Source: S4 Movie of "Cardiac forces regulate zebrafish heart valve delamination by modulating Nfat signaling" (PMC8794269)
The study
The authors image the superior atrioventricular valve in living zebrafish embryos, in beating and stopped hearts, to learn how it takes shape after endocardial cells have moved into the cardiac jelly, and what role mechanical forces play.

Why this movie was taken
It is part of the basic description of normal valve formation, filmed in the beating heart. The embryo is Tg(fli1a:gal4ff;UAS:Kaede), with Kaede in endocardial cells. A cell in the atrioventricular canal was photoconverted at 48 hours postfertilization (hpf). Magenta is photoconverted Kaede, green is unphotoconverted; overlap looks white. Four panels, left to right, show the canal of the same heart at 74, 74.5, 75 and 75.5 hpf. Each plays the cardiac cycle, with a clock in ms; the movie loops three times. Beating hearts were filmed by spinning disk at 100 frames per second. The paper's images have the ventricle toward the left, atrium toward the right. A blue arrow is the authors' annotation. No scale is given.

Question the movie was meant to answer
How do the shape, arrangement and motion of the valve tissue during the heartbeat compare between these four time points?

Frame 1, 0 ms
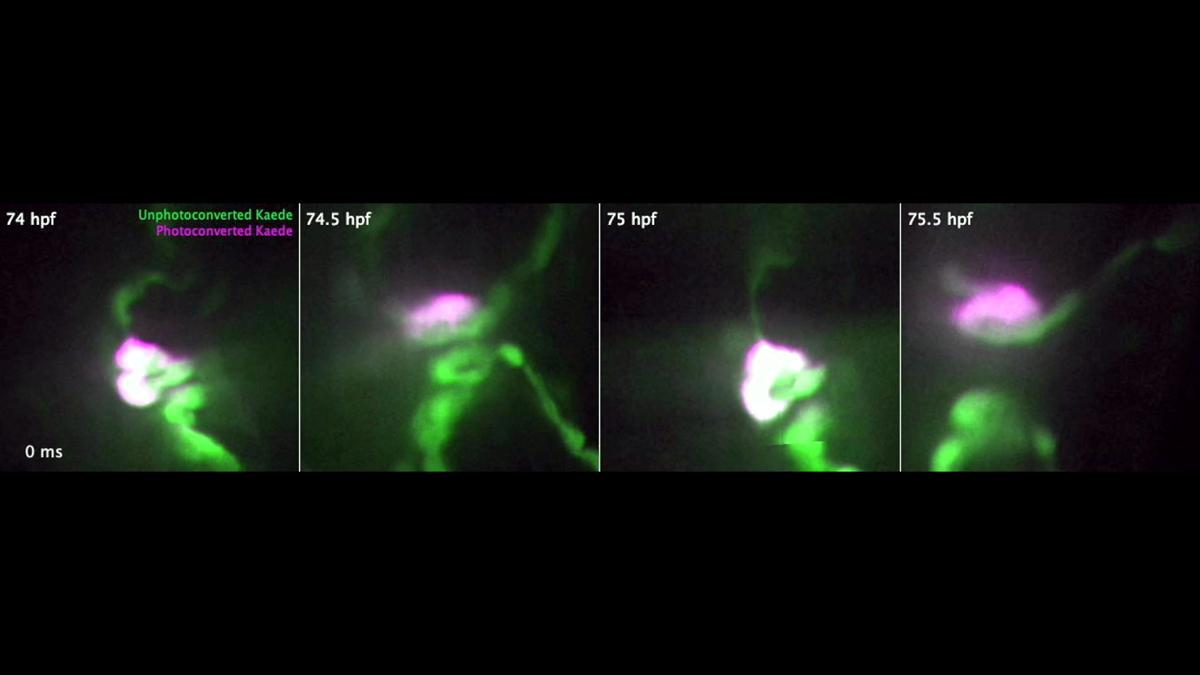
The atrioventricular canal, between ventricle (left) and atrium (right), is building its superior valve from endocardium, the sheet lining the heart. Canal endocardial cells have moved into the cardiac jelly, the matrix between endocardium and myocardium, so the tissue has a blood-facing layer and cells behind it. Each beat, the canal opens for atrial blood to enter the ventricle, then narrows to limit backflow, repeatedly deforming this soft tissue. Kaede converted in one cell at 48 hpf persists and is inherited, while new unconverted Kaede accumulates, so the converted signal marks that cell or its probable descendants. Myocardium and jelly are unlabelled.

At 74 and 75 hpf, the marked tissue is a compact, bulging mass close to the opposing inferior endocardium; at 75 hpf it curls around a pocket of weaker converted signal, suggesting a fold or cavity. At 74.5 and 75.5 hpf, marked cells form a flatter cushion with mostly unconverted endocardium along its lumen-facing side. The walls nearly touch at 74.5 hpf, whereas a wide lumen separates them at 75.5 hpf.

These differences needn't mean remodelling every half hour: the four beats may not be phase-matched, and the optical plane may differ. The full cycles should separate beat-driven deformation from lasting changes in shape.

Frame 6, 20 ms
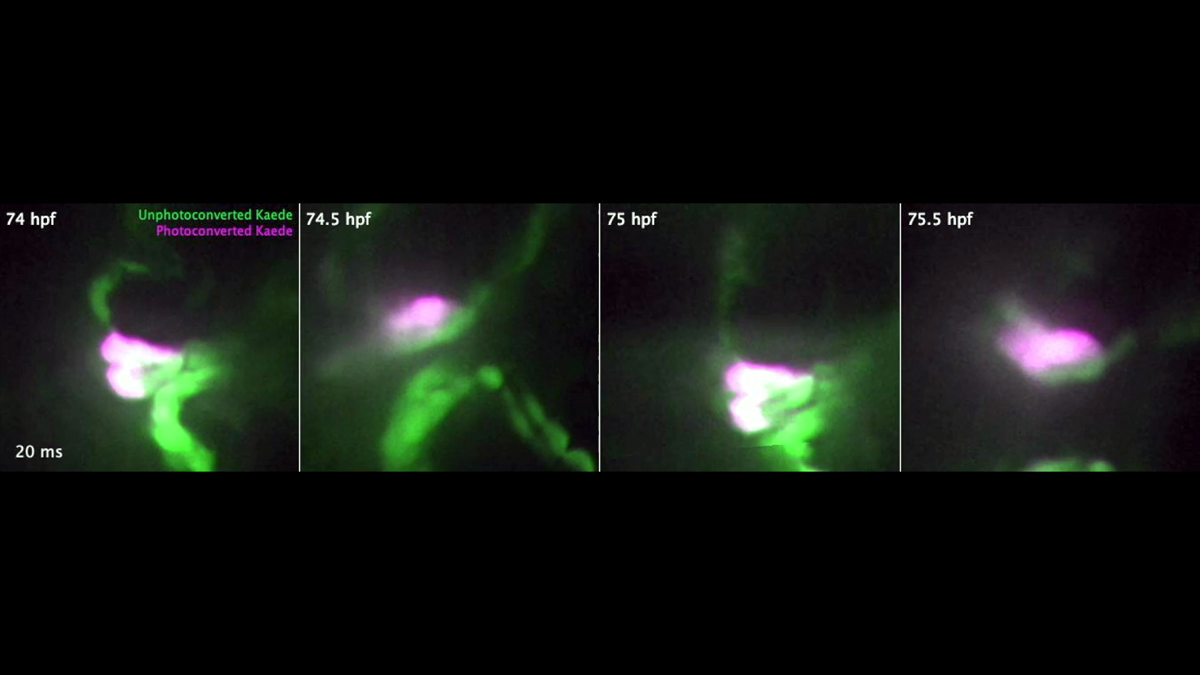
The heartbeat is deforming the valve tissue passively: 20 ms is far too short for cells to migrate or actively remodel. At 74 and 75 hpf the canal is finishing its closure as it shifts toward the ventricle. The inferior endocardium presses up against the marked mass, so that only a thin, fading slit is left between the walls at 75 hpf. The mass's jelly-facing side flattens and spreads toward the atrium, and at 75 hpf the weakly converted pocket narrows to a slit. That fits a soft fold being squeezed, perhaps by ventricular contraction, although no chamber contraction is visible here.

At 74.5 hpf the canal also moves toward the ventricle, but the inferior wall withdraws and a lumen opens. At 75.5 hpf the marked cushion instead swings toward the atrium while the inferior wall drops almost out of view, as might happen if atrial contraction is pulling on the open canal. It looks stretched partway through, which motion blur could exaggerate. Throughout, unconverted endocardium remains on its lumen side. These opposing motions strengthen the case that the four beats are not phase-matched.

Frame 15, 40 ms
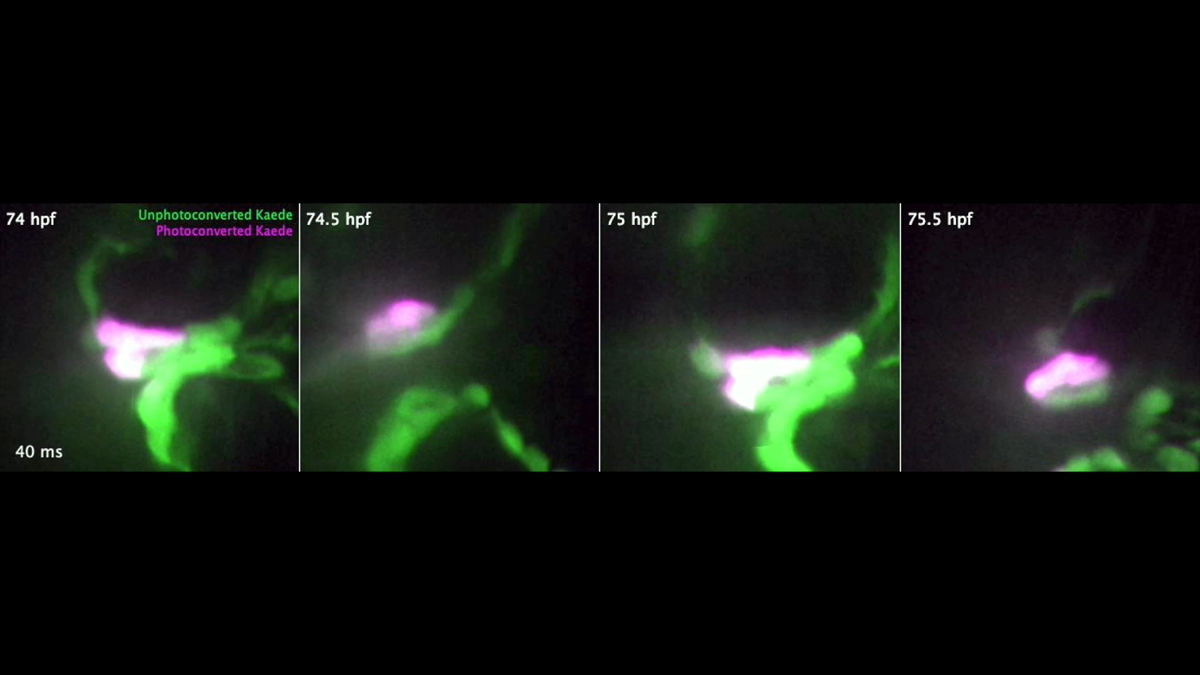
At 75.5 hpf, the superior cushion swings into the lumen. Its ventricular end dips and the inferior endocardium comes back into view on the atrial side, although the canal stays open. Most of this occurs by 30 ms and then slows, as might happen when flow through the canal eases or reverses. A dark slit now separates the marked cells from the unconverted lumen-facing endocardium, so the cushion is two-layered here. The layers may be shearing apart, or less motion blur may reveal an existing gap. Marked cells reach the ventricular tip.

At 74 and 75 hpf the canal stays sealed, and atrial-side endocardium comes into view as if drawn toward the ventricle. The fold broadens along its jelly side, and at 75 hpf its pocket has nearly gone, supporting compression. At 74.5 hpf both walls travel toward the ventricle while their gap widens, consistent with continued opening and probably ventricular filling.

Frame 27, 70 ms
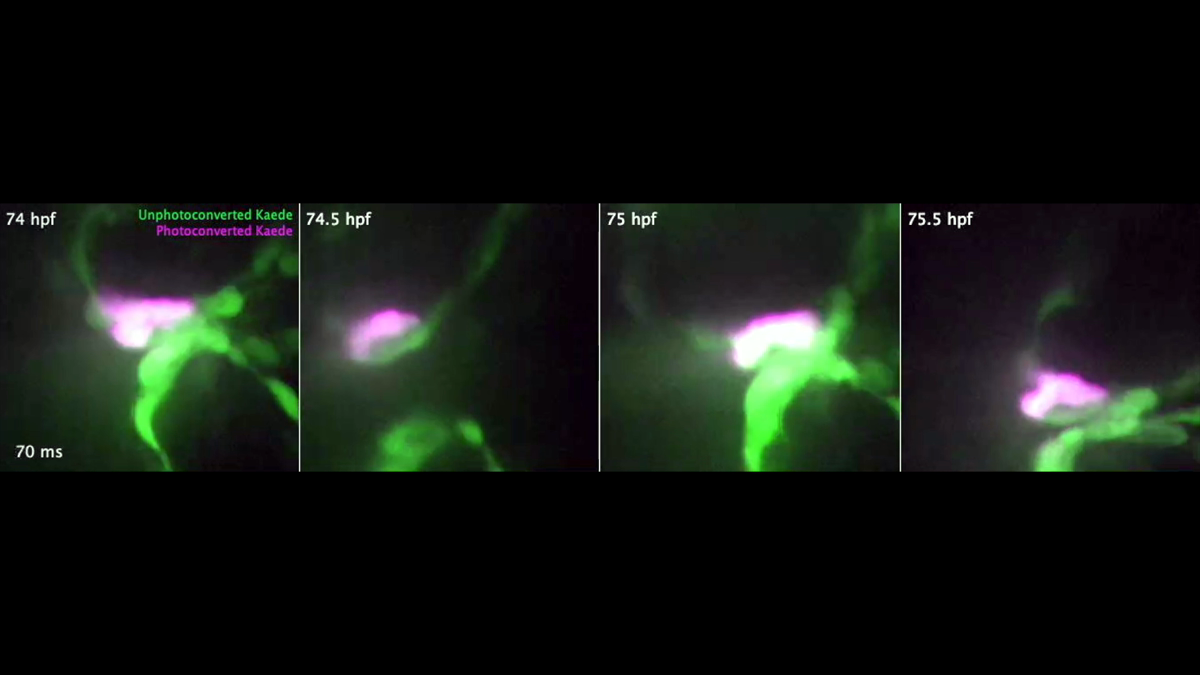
The 75.5 hpf canal closes over these 30 ms. The inferior endocardium sweeps up from the atrial and lower side, nears the superior cushion by 60 ms and meets it by 70 ms. The cushion sinks to meet it, with its unconverted lumen-facing layer between the marked cells and the opposite wall. Closure is probably driven by falling or reversing flow plus canal narrowing, with the soft tissue filling the remaining gap. The marked tissue now sits against the inferior wall much as at 74 and 75 hpf, so part of the earlier contrast between time points was cardiac phase.

At 74 and 75 hpf the canal remains sealed but is probably unloading. The bulky inferior endocardium draws out into a tapering strand, especially at 75 hpf, where the marked mass also tilts and shifts toward the atrium. At 74.5 hpf, the cushion dips toward the ventricle while the inferior wall recedes, so the lumen stays open.

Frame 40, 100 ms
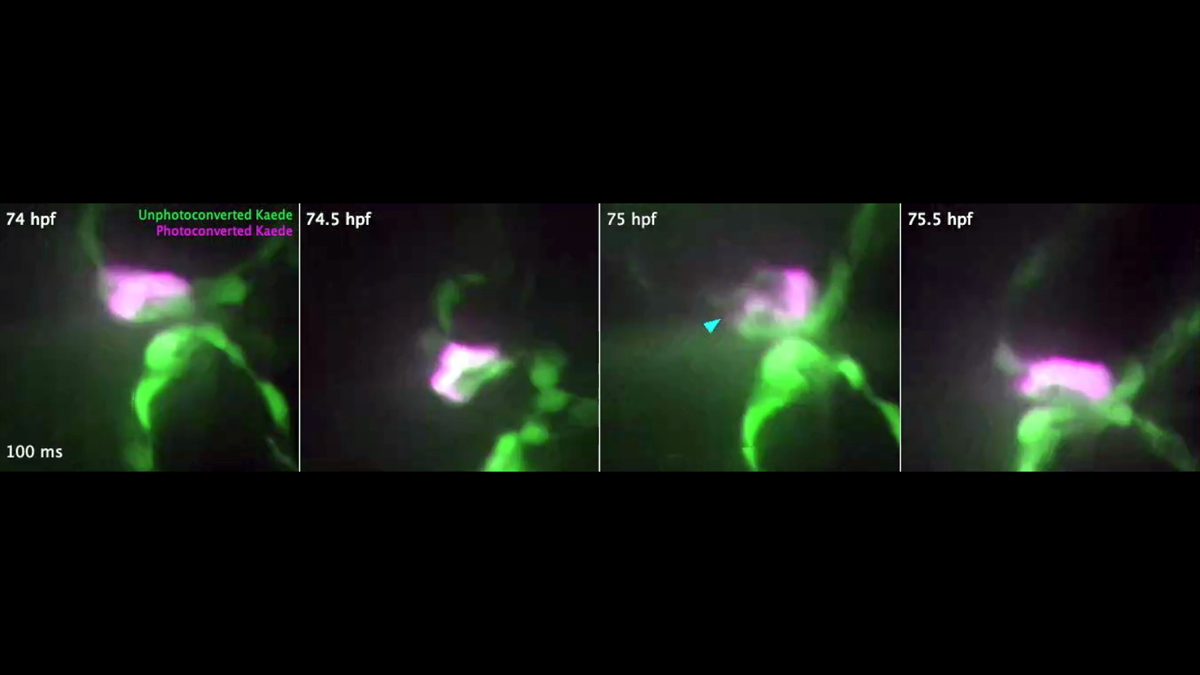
At 74 and 75 hpf the closed canal is probably unloading. At 74 hpf the superior cushion lifts away from the inferior endocardium, leaving a dark gap by 100 ms and exposing an unconverted lumen-facing layer that compression had hidden. At 75 hpf two spaces appear while the walls are still in contact. The small pocket between the marked cells and the lumen-facing layer, squeezed shut earlier, returns at 80 ms. From 90 ms a second, larger hollow opens on the jelly side: strongly marked cells bound it toward the atrium, a weakly marked lobe lies beneath, and the authors' arrow points at its ventricular side. So the deep, marked tissue is parting from the canal wall, or opening within itself. Elastic recoil or fluid entering from the ventricular side could do this in 10 ms, though movement through the focal plane could contribute.

At 74.5 hpf the cushion swings into the lumen and toward the atrium, fastest between 70 and 90 ms. Marked cells wrap the ventricular tip, and a slit again separates them from the unconverted layer. This resembles 75.5 hpf at 40 ms, supporting a phase offset. The 75.5 hpf canal stays closed; its marked layer broadens and flattens against the inferior wall, probably under closing pressure.

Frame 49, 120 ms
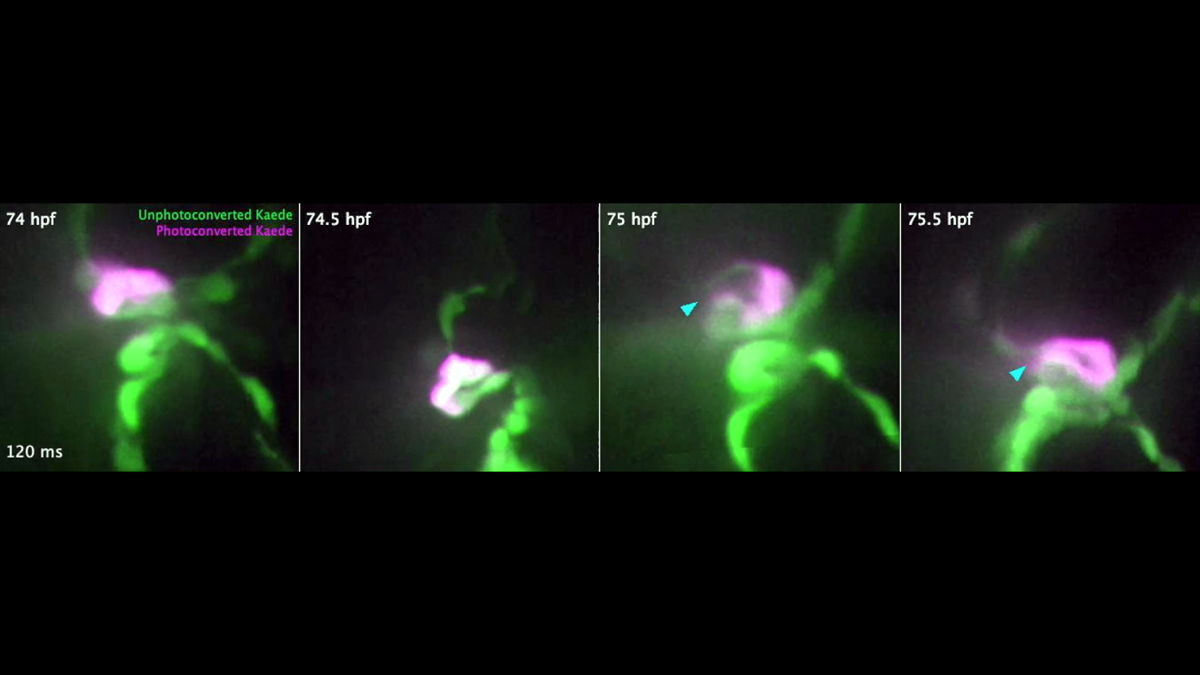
At 75.5 hpf, the valve tissue opens a hollow while the canal stays closed. The marked layer shortens, mostly by drawing in its ventricular end, and a slit distinct by 120 ms, beside the authors' arrow, splits it into a deep limb on the jelly side and a limb backing the unconverted lumen-facing cells. The split therefore runs through the marked tissue, between the future leaflet and its attachment to the canal wall. It differs from the cup at 75 hpf, 0 ms, which wraps an unconverted core and faces the atrium. Ventricular fluid pushing into the tissue or elastic recoil as closing load changes could open it; tissue entering the focal plane could also reveal an existing cavity.

At 75 hpf, the canal moves toward the ventricle and its jelly-side hollow rounds out, with strongly marked cells on the atrial side and a weakly marked lobe beneath, an arrangement close to that at 75.5 hpf. A thin gap now separates the lumen-facing layer from the inferior endocardium. At 74 hpf, the cushion also moves toward the ventricle and stays separated, but its marked mass remains solid.

At 74.5 hpf, the inferior endocardium approaches the cushion's atrial end, starting the closure seen earlier at 75.5 hpf.

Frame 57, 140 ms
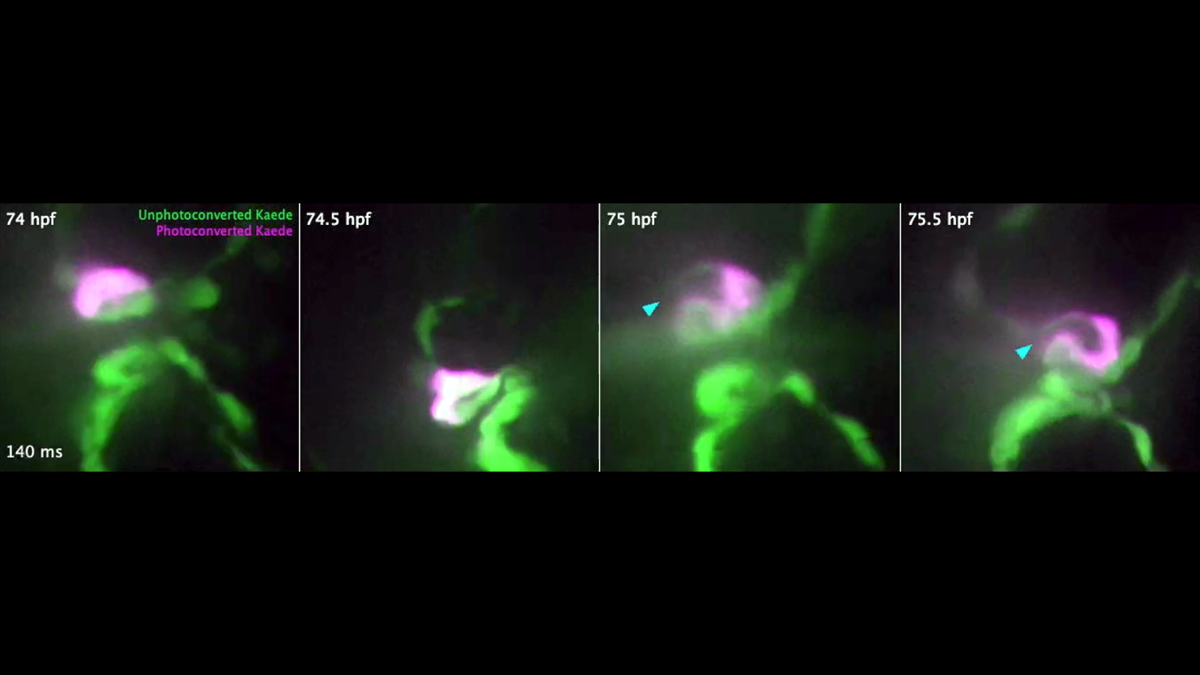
At 74 and 75 hpf the canal is opening. The superior valve tissue and inferior endocardium both move toward the ventricle, but the inferior wall also withdraws, so the slit at 75 hpf becomes a clear lumen, widening most after 130 ms. Atrial filling pressure or inflow probably parts the walls. The 75 hpf hollow persists after contact is lost, so it does not depend on the walls pressing together.

At 75.5 hpf the canal stays closed while the marked layer opens into a hook, its bend on the atrial side. The hollow enlarges between a thin, weakly labelled roof against the canal wall and a marked limb that backs the lumen-facing cells, and its mouth faces the ventricle. That is the geometry expected if a leaflet is starting to peel off the wall: in other zebrafish work the two-layered cushion splits to release a two-cell-thick leaflet (PMC13025464). Whether blood or jelly fills the space cannot be told here, and a focal shift remains possible.

At 74.5 hpf the inferior endocardium sweeps in along the cushion's atrial side, nearly closing the canal. This repeats the 75.5 hpf closure about 70 ms later, so the two recordings share a similar closing motion, offset in phase.

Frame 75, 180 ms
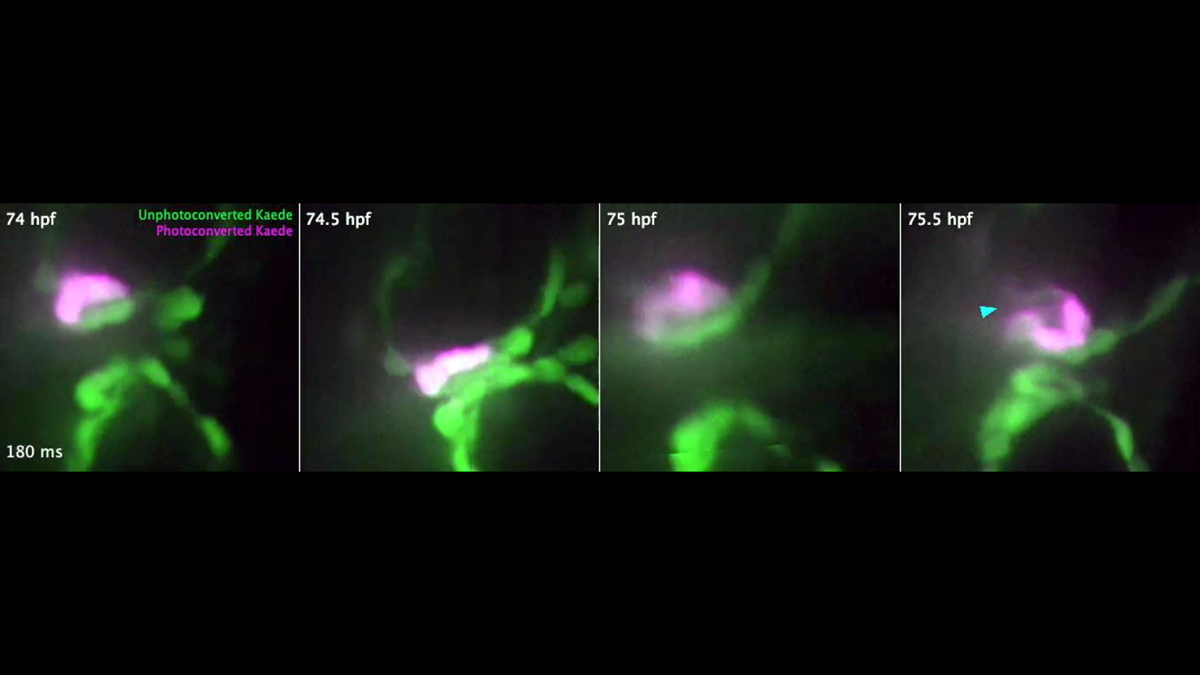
At each time point the valve continues through one sequence of closing, hollowing or lifting, and opening. At 74.5 hpf the canal seals by about 160 ms. The inferior endocardium spreads along the cushion's unconverted lumen-facing layer, while the blocky marked layer thins into an oblique strip and more atrial-side endocardium enters view. Closing pressure probably spreads this soft tissue, as at 75.5 hpf around 100 ms.

At 75.5 hpf the valve moves toward the ventricle and separates from the inferior wall after about 150 ms, keeping its hollow, so closing contact is not what holds it open.

At 75 hpf the inferior wall withdraws, and the hollow fades into a compact marked mass over unconverted endocardium, losing its arrow by 180 ms. The hollow outlasts contact but not wide opening; perhaps the fold unfurls as the tissue is stretched, or its limbs press together again, though focal shift could hide it. At 74 hpf opening continues slowly, without a comparable hollow.

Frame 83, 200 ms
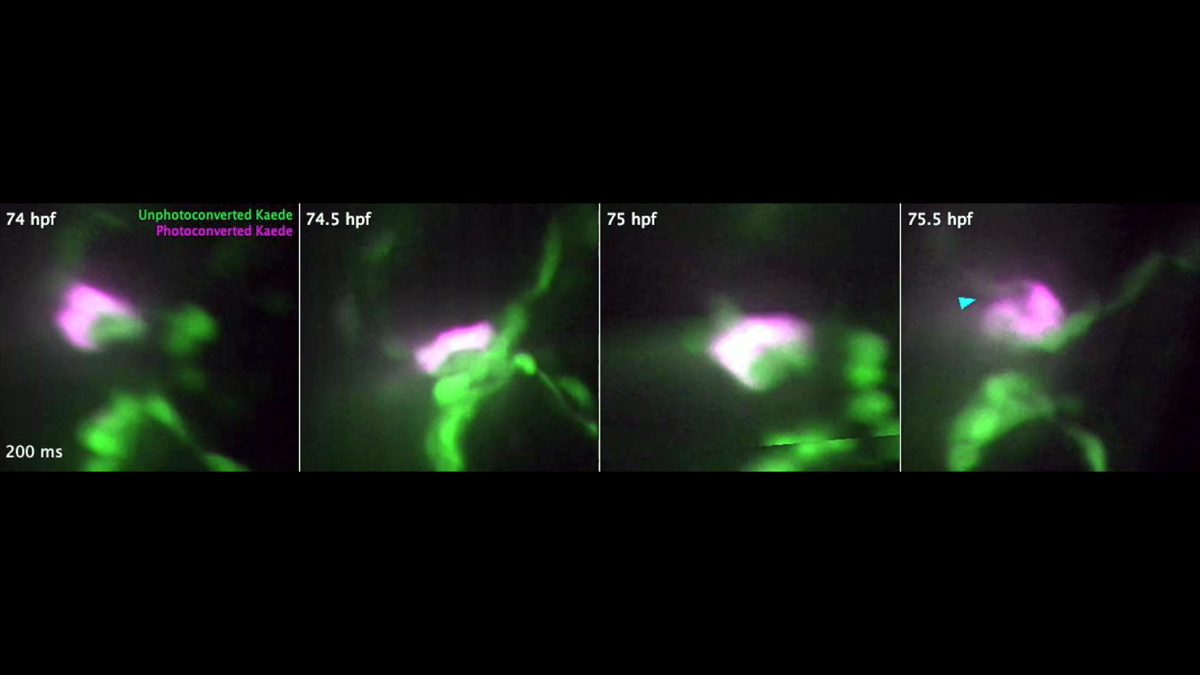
At 75 hpf, the superior valve tissue makes the swing seen earlier at 75.5 and 74.5 hpf. The cushion moves toward the atrium by 190 ms as the inferior wall drops away; by 200 ms its ventricular end has swung down into the lumen and atrial-side endocardium has entered view. Marked cells cap this tip, with unconverted cells on the atrial and lumen side. Because the first part happens in an open canal, contraction of the atrium probably pulls the cushion its way; slowing or reversing inflow may then turn the tip. This third example, roughly 170 ms after 75.5 hpf, suggests a shared motion at different phases.

At 75.5 hpf, the canal opens further and the hollow partly fills in as the tissue rounds up. That weakens my idea that the hollow disappears by stretching and unfurling: it may collapse, or leave focus.

At 74.5 hpf, the canal stays sealed while its inferior endocardium thins toward the atrium, probably an early sign of unloading. At 74 hpf, the inferior wall recedes and the cushion begins turning back toward the atrium, perhaps starting its own swing.

